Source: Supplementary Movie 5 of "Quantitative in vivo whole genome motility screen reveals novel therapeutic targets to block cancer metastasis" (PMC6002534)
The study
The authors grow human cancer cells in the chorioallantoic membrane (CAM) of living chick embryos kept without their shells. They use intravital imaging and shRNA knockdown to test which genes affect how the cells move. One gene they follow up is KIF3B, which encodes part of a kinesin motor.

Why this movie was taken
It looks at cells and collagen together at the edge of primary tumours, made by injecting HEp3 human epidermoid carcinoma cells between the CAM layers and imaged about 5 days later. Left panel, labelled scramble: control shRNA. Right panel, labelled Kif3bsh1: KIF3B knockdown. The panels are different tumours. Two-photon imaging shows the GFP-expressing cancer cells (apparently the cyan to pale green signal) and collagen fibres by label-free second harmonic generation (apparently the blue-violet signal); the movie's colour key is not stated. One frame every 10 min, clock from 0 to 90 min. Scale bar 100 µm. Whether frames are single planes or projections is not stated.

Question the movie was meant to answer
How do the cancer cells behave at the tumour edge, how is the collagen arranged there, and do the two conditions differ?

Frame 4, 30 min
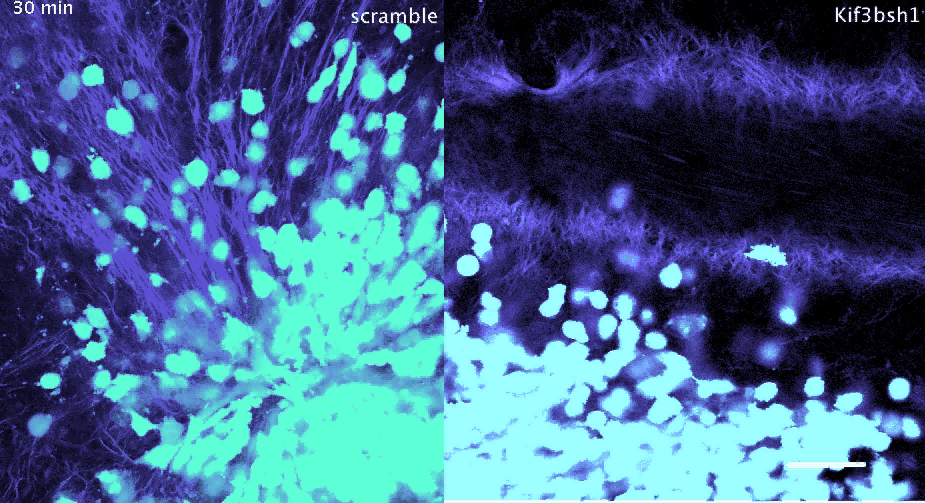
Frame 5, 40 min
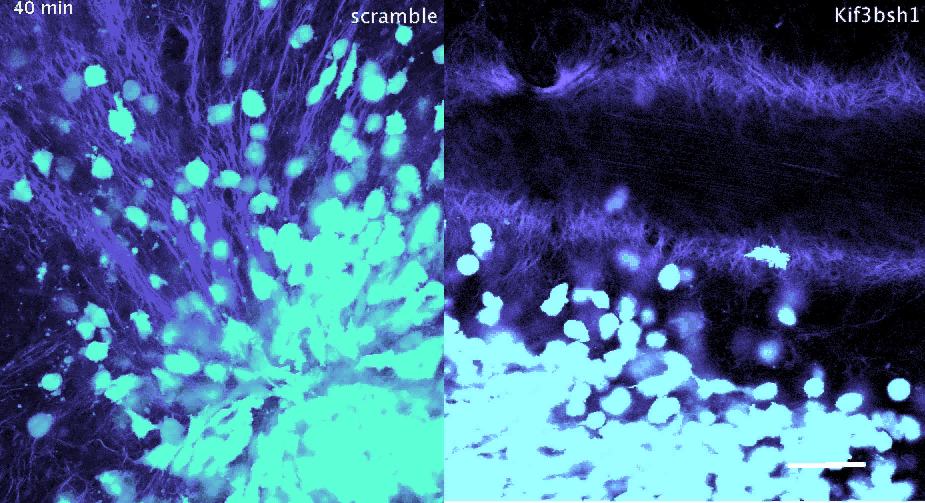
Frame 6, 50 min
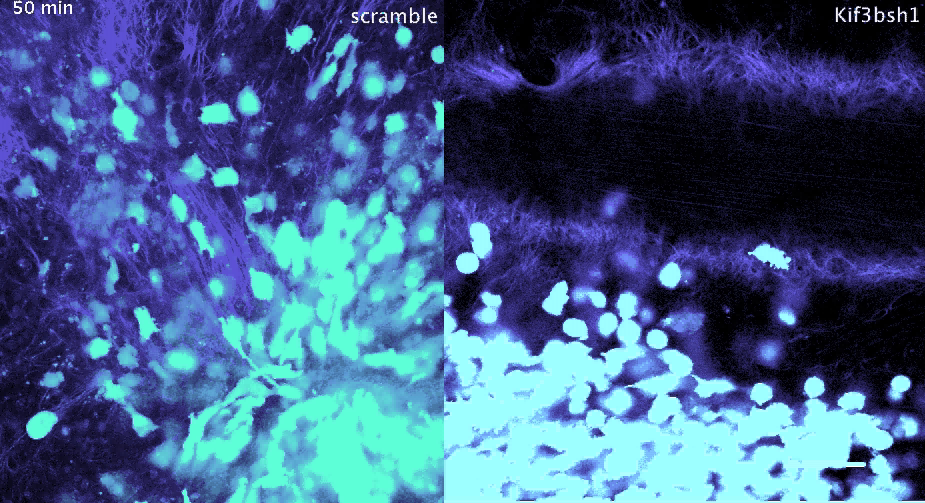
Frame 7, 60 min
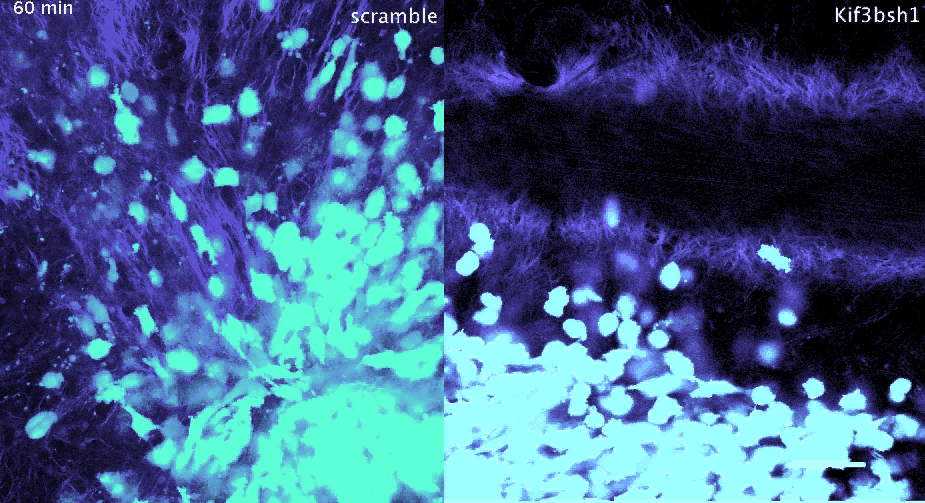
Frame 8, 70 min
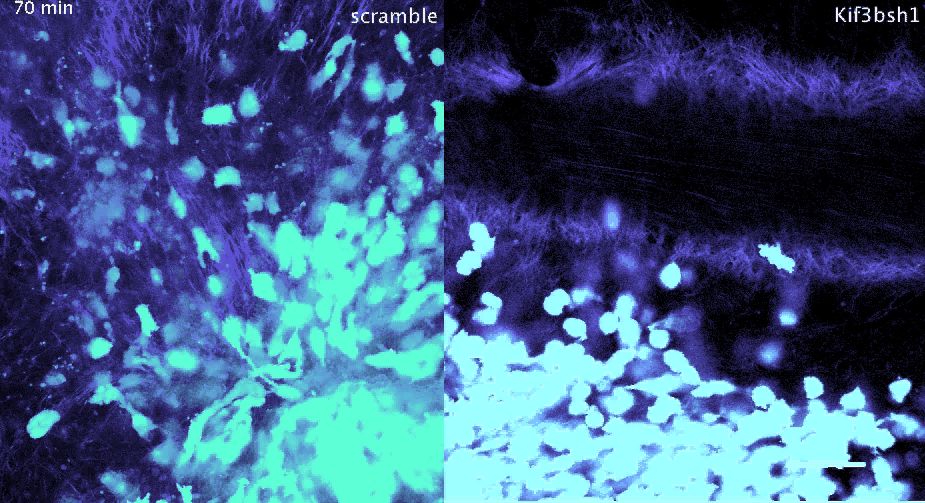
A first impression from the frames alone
Outward projection grows while the cell body and its neighbours move toward the tumour. Frames: a short outward point at 30 min becomes a projection, and the cell spans about 100 µm by 90 min. The body ends closer to the tumour, and two compact neighbours also shift inward by less. The tip ends farther out, so tip and surrounding tissue separate. Established: a protrusion with effective traction should pull the body toward its tip or draw fibres toward the cell. Inference: the tip may be extending along or anchored to fibres while the body is carried inward, so the cell is stretched between two mechanically different places. A depth change that gradually uncovers an existing process could explain part of it, but the projection is seen again after focal shifts.

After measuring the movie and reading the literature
Cell arm grows outward while tissue slides inward
At the edge of one control tumour, one cancer cell appeared to grow a long arm away from the tumour while its body moved toward it, and much of that body movement was shared by nearby collagen and cells.

This is one cell in one tumour, with no depth data. Whether the whole process already existed at the start, and whether it carries tension, cannot be tested here.

The cell begins as a compact oval among radial collagen fibres. A short point appears at 30 min and becomes a tapered arm; by 90 min the cell spans about 99 µm. The tip moves about 25 µm outward from 30 to 90 min. Over the whole movie the body moves about 26 µm inward and two outer neighbours about 16 and 20 µm. The reader's description is right. Of eight outlying cells tracked for the first 40 min, only this one lengthened clearly.

The body's backward movement is largely not its own early on. Collagen beside it also slides inward, by 11.5-15 px of the body's 21. Over 0-40 min, seven of eight cells keep within 4 px of local collagen along the inward axis, this one included. From 50 to 70 min, without a depth jump, the body exceeds collagen by only 2-4 px, close to the scatter of other cells. Over the whole movie the excess is 6-9 px, so shared movement does not explain everything, but much of it spans poorly tracked depth changes.

The tip does not ride inward. It advances about 33-35 µm against the fibres, of which 16-21 µm falls in intervals without a jump. A tail left behind would not do this, and a tip fixed to tissue would not either. The arm is only roughly along the fibres, 12-23 degrees off their well-resolved direction.

Depth remains the strongest rival. The plane changes at 40-50 and 80-90 min and drifts otherwise. A neighbouring thin process appears suddenly at the first change. The studied arm instead grows in steps, beginning before it, which favours real growth without proving it.

Among three other movies I saw no exact repeat; one cell in each of two colony movies recedes while a neck to another cell lengthens.

The paper reports dominant protrusions along aligned collagen and plots their angle, without mentioning inward tissue movement or opposed tip and body as far as I found. Fig. 4b shows the field before the arm forms. The nearest study I opened describes 30-100 µm outward arms with collagen pulled inward around spheroids; another shows inward collagen flow during invasion. What is left is a single in vivo example of a known kind, with a small unproven extra slip of the body.

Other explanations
1. Depth change or tilting uncovers an existing process (about 25% as main cause; probably contributes). For: plane changes at 40-50 and 80-90 min (adjacent GFP-map correlation 0.93 and 0.92, otherwise 0.97-0.99); slow change of the collagen pattern over 0-30 min; another thin process near (170,120) appears suddenly at 50 min and fades and returns; body brightness falls after 60 min. Against: this process grows in steps, starting before the first jump. Not excluded without z data.
2. First reader's version: cell stretched between an anchored tip and an inward-carried body (about 10%). For: 6-9 px of body excess over collagen across 0-90 min. Against: the tip advances relative to tissue instead of staying fixed; in jump-free intervals the body excess (2-4 px) is within or just beyond the scatter of other cells; most lengthening is tip advance. Tension and anchorage untested.
3. Cell migrating inward with a trailing tail (about 3%): contradicted by tip advance.
4. Tip belongs to another cell in line (about 2%): visible continuity argues against it.
5. Stage drift or registration: cannot move tip and body oppositely, and the inward collagen shift is larger in the outer fan than in the inner fan, so it is not pure translation; tissue tilt could make part of the collagen shift.

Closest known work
Nearest: PMC10605924 (opened, passages). Spheroid cells send 30-100 µm protrusions outward at 25 ± 15 µm/h while collagen is pulled inward by myosin II. Same: arm length, rate of the same order, outward arm with inward collagen. Different: cells leaving a spheroid through a basement membrane, bodies then go outward; the authors say such arms are absent in cells migrating individually in 3D matrix. Left as new: one apparently detached cell in living tissue.
PMC4896628 (opened, passages): collagen flows toward spheroids during invasion and becomes radial. Different: in vitro, no tip/body comparison.
PMC4589685 (opened, passages): fibre alignment orients protrusions. Different: no tissue flow.
Abstract openings only, not opened: PMC2764386 (protrusive dynamics and matrix contraction in fibroblasts), PMC11069407 (far-field matrix contracts toward glioblastoma spheroids), PMC7480866 (push-pull migration model).

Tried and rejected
Whole-panel phase correlation locked at zero shift and was uninformative. Automatic segmentation merged the cell with neighbours in several frames, so tips came from a narrow band; the 80 min tip was dropped. The 8-cell and 6-cell comparisons came out against a distinctive body movement in jump-free intervals and narrowed my first reading of a late slip. A direct 50-80 min collagen match gave y = 0 (10 tiles, low threshold), against +1.5 from summed steps, so the collagen share of late inward motion is small and uncertain. Radial compression of the fan (affine fits) not pursued because tilt could give it. MOESM6 SRPK1 cell rejected as a repeat. Knockdown panel not tracked: no matching outlying cell in a fan.

